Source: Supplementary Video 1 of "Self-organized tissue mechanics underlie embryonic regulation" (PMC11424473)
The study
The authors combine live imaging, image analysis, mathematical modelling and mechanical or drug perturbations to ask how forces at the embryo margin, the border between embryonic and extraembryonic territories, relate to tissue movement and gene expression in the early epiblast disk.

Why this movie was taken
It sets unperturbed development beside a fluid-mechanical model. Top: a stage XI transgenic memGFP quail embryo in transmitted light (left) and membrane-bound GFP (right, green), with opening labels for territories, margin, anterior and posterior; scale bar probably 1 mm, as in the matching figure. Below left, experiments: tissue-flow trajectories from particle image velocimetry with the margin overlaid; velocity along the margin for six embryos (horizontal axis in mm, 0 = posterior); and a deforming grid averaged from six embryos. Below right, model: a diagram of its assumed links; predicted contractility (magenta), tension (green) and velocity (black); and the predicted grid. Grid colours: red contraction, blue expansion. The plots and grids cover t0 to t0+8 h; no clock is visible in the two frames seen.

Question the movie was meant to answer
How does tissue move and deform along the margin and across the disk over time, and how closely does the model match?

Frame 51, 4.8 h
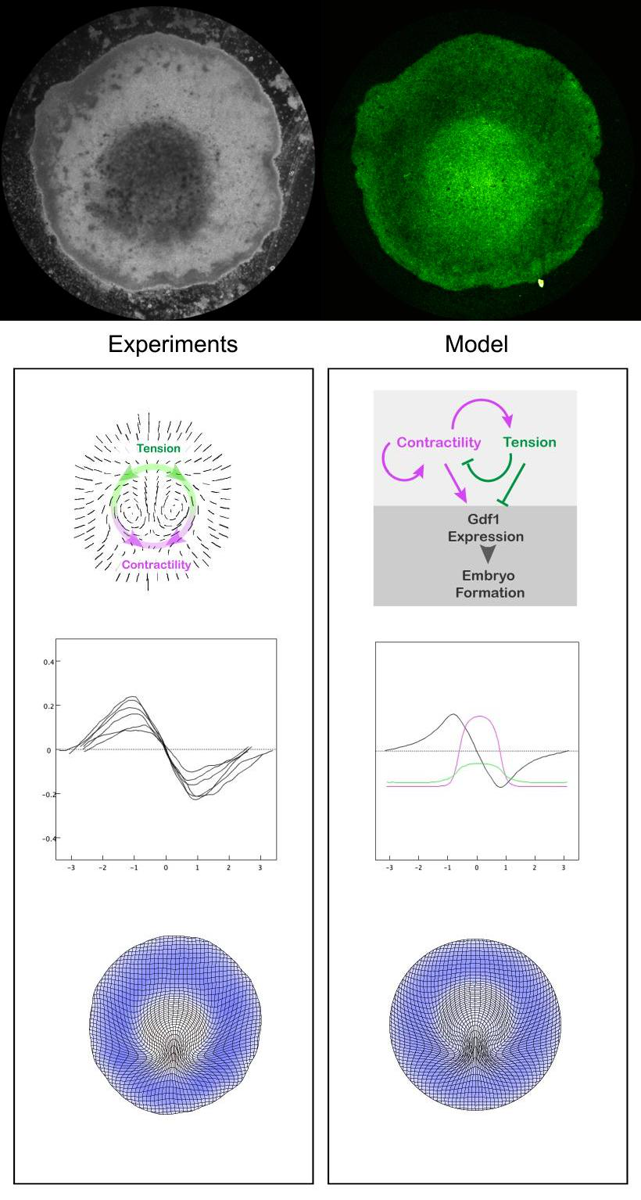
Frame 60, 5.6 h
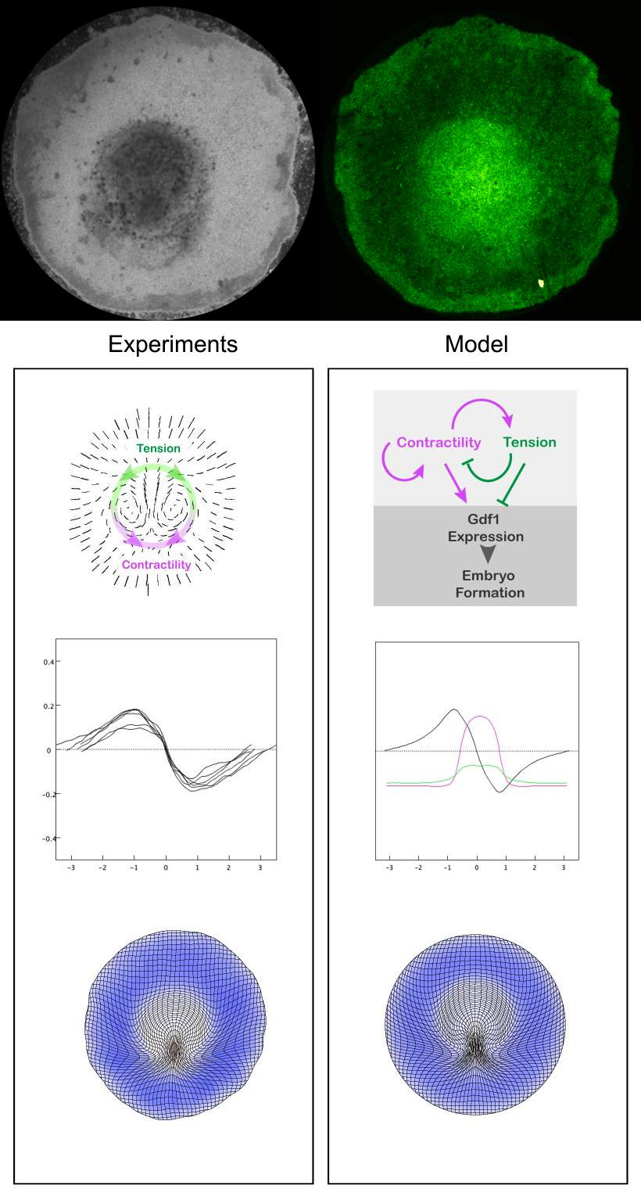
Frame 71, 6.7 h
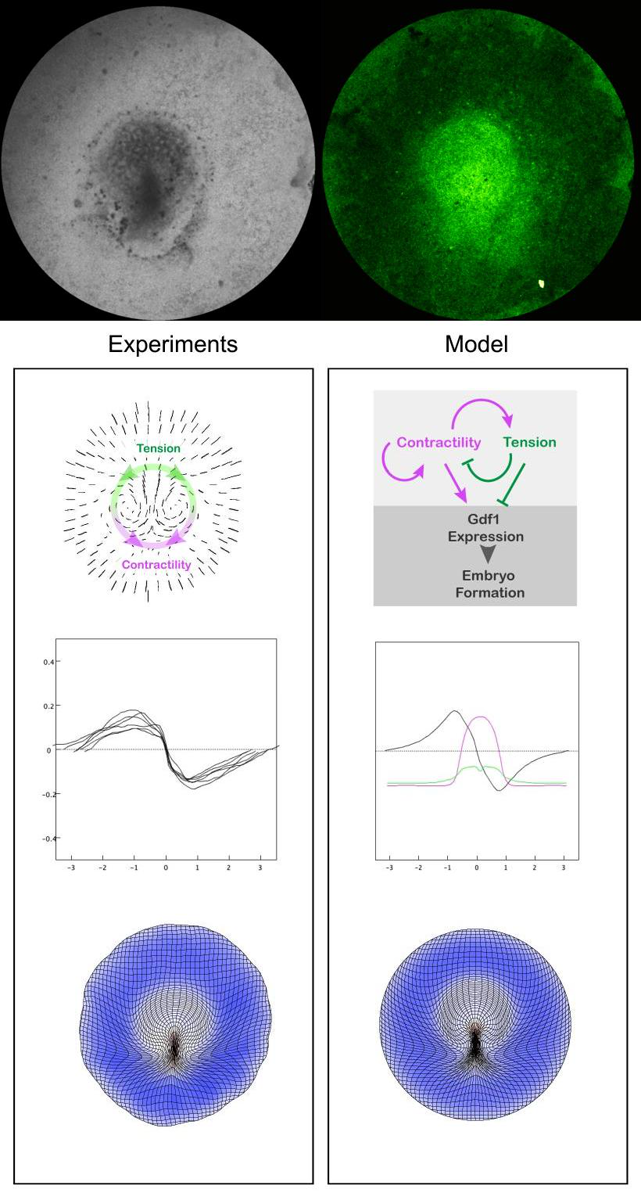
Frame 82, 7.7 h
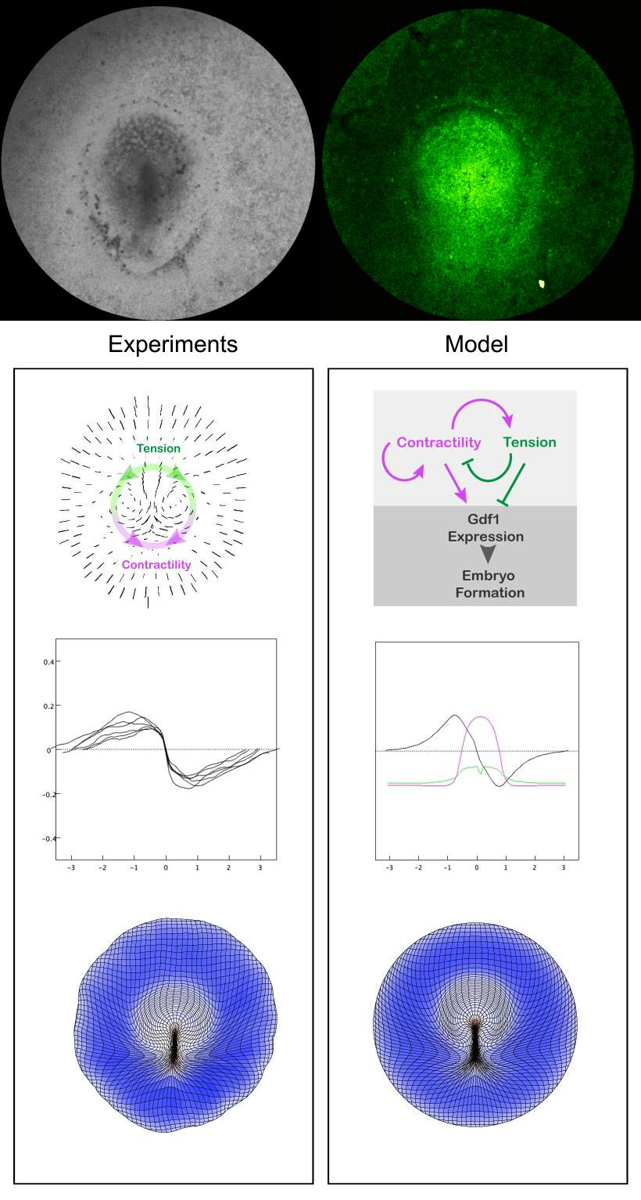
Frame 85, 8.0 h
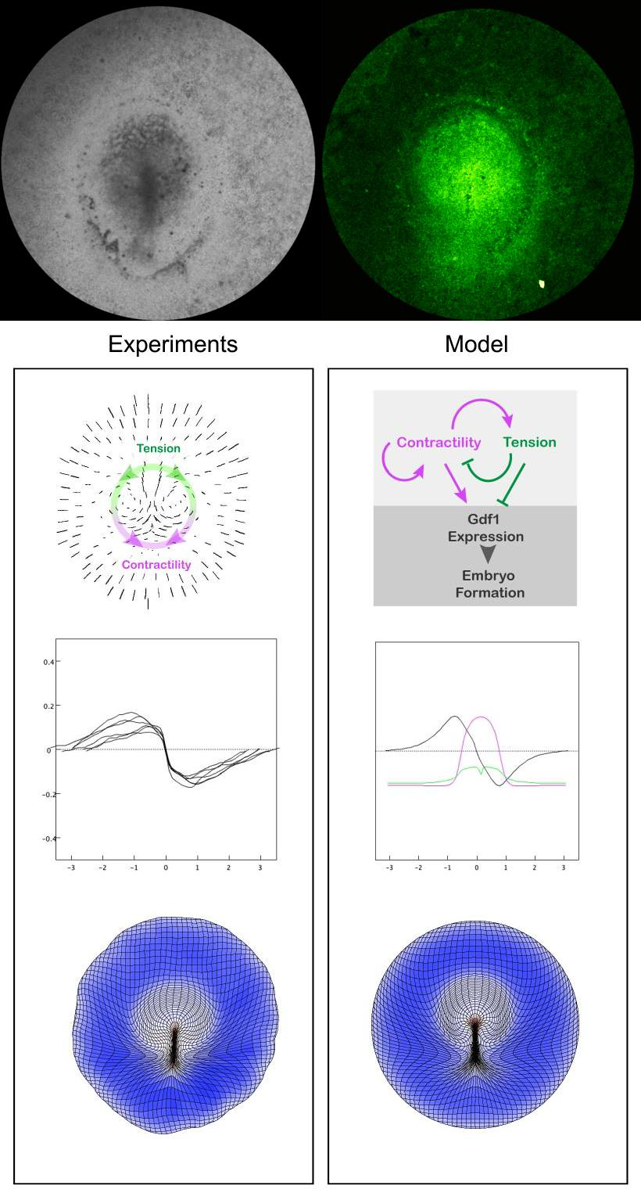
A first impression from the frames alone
The candidate streak condenses first as a compact spot well inside the embryo, then lengthens, largely toward the posterior. Seen: at about 5.6-6.1 h a roughly round or triangular dark focus appears inside the posterior half of the dark territory, clearly anterior to the posterior outline. By 6.7-7.7 h it is a band reaching posteriorly. Established knowledge: the avian streak is usually described as arising at the posterior margin and extending anteriorly. Inference: the visible growth may run opposite to the textbook direction because the first optical density marks where the two flows meet, or gathered hypoblast, rather than the first mesendoderm. Alternatively the posterior part is present early but masked by bright overlying material.

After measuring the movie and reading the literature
Young streak lengthens headward first, then tailward
In this one quail embryo the first visible sign of the body axis is a compact dark patch a little in front of the rear border, which lengthens first toward the head and only later toward the tail, as published chick work would predict.

Before the avian streak forms, epiblast near the posterior margin sweeps to the midline in two counter-rotating flows. The first reader saw a dark spot inside the embryo lengthen backwards and suggested growth against the textbook direction.

What cannot be tested comes first. This embryo has no layer marker or section, and no second intact embryo in transmitted light is available (0 of 4 movies opened). Cause and cell identity are therefore open, and the measurements describe one embryo.

The spot is real. Midline darkness is absent at frame 53, clear by 60 and maximal at 71, centred on the midline. Its core is at first as long as wide, then elongates.

The direction is half right. In all seven measurement settings the early gain, frames 61 to about 71, is mainly anterior. In all seven the later gain, to frames 84-85, is mainly posterior. Over the whole interval anterior gain is larger in five of seven; a fixed threshold of 15 grey levels and the narrowest band say otherwise. The reader's account fits the second phase and misses the first.

Tracked tissue helps interpret the ends. The anterior tip runs ahead of the tissue that first marked it by 20-25 pixels from frame 63 but only 7-16 from frame 67, which suggests recruitment. The posterior half-max end stays within tissue tracked from frame 63, as transport predicts; the fainter threshold end runs 5-16 pixels beyond it, so later condensation or unmasking probably contributes. A bright arc behind the streak retreats over the same frames.

'Well inside the embryo' needs tempering. The advected margin pole lies about 0.5 mm behind the spot centre but only about 0.15 mm behind its rear edge by GFP flow, further by TL flow.

The paper's data mostly fit an ordinary account. The averaged six-embryo grid compacts at a focus and extends both ways, though without a late posterior phase. Fig. 1e shows the final rod. In another embryo a GDF1 spot coexists with a BRA triangle based posteriorly, so posterior streak identity need not follow the optical focus. A cut posterior half, in contrast, contracts as a band from the start, and the GFP ridge here is weak, so hypoblast gathering is not excluded.

The literature has both parts: a streak appearing abruptly as a triangle (PMC4029171), and elongation forward first, then backward from a saddle point (PMC7511600). What remains is a measurement in one quail embryo. The reversed-growth reading is not supported. Sections with BRA and hypoblast markers at frames 60-71 would settle masking and identity.

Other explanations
1. Whole-streak growth opposite to the textbook direction (first reader), about 5%. For: posterior gain dominates after frame 71 (7 of 7) and over the whole interval at threshold 15 and, marginally, in the narrowest band. Against: the first phase is anterior-dominated (7 of 7), and two-way growth is already described.

2. Posterior part present earlier but masked by bright overlying or lower-layer material, about 40% as a contributor. For: a bright arc just behind the band retreats from y 232 to 270 over frames 60-85; the fixed-threshold rear end outruns tracked tissue by 5-16 px; BRA already forms a posterior-based triangle in other intact embryos. Against: the GFP ridge also ends near y 220-230 at frame 62 and reaches about 250 by 85, but that ridge is weak.

3. Lower-layer (hypoblast) gathering alone, about 15%. For: dark islands lie nearby and TL cannot separate layers; TL and GFP flows disagree. Against: modest GFP ridge rise on the same rows. Not excluded.

4. Focus, drift or threshold artefact, under 5% for the spot. Against: gradual, midline-specific rise. Threshold choice does alter the total balance of growth.

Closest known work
Nearest: PMC7511600 (opened by passages; review of avian gastrulation). Tissue flows diverge anteriorly and posteriorly from a saddle point; at early elongation most streak flow runs posterior to anterior, later most is reversed and the streak elongates backwards. Same: two-way growth in that order. Differs: tissue flow, mainly chick, rather than optical density in quail.

PMC4029171 (opened by passages; chick): the streak 'appears abruptly, forming a triangular structure within 10-30 min'. Same: abrupt triangular onset. Differs: here contrast builds over about 1-2 h; the passages read do not measure the ends.

PMC11087055 (opened by passages): a posterior cell cluster first, then anterior extension. Differs: no posterior phase in the passages read.

PMC2868022 (abstract only): model with flows carrying mesoderm cells from over Koller's sickle to the midline.

Left as new: only end-by-end measurements of optical density in one quail embryo.

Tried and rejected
Darkest-point tracking locked onto debris and the general dark disc. Threshold 6 leaked (anterior end jumped to y 111). TL and GFP flows differ by about 12-19 px on the late posterior margin; both are quoted. Round-trip error is 0.25-0.88 px median, up to 2.8 px, which does not test accuracy. Grid darkness is support only. My first wording, that the posterior end moves no faster than tissue, holds at half-max from frame 63 but not at threshold 15, so it was narrowed. Literature searches on two-way elongation and streak onset gave no closer open paper.

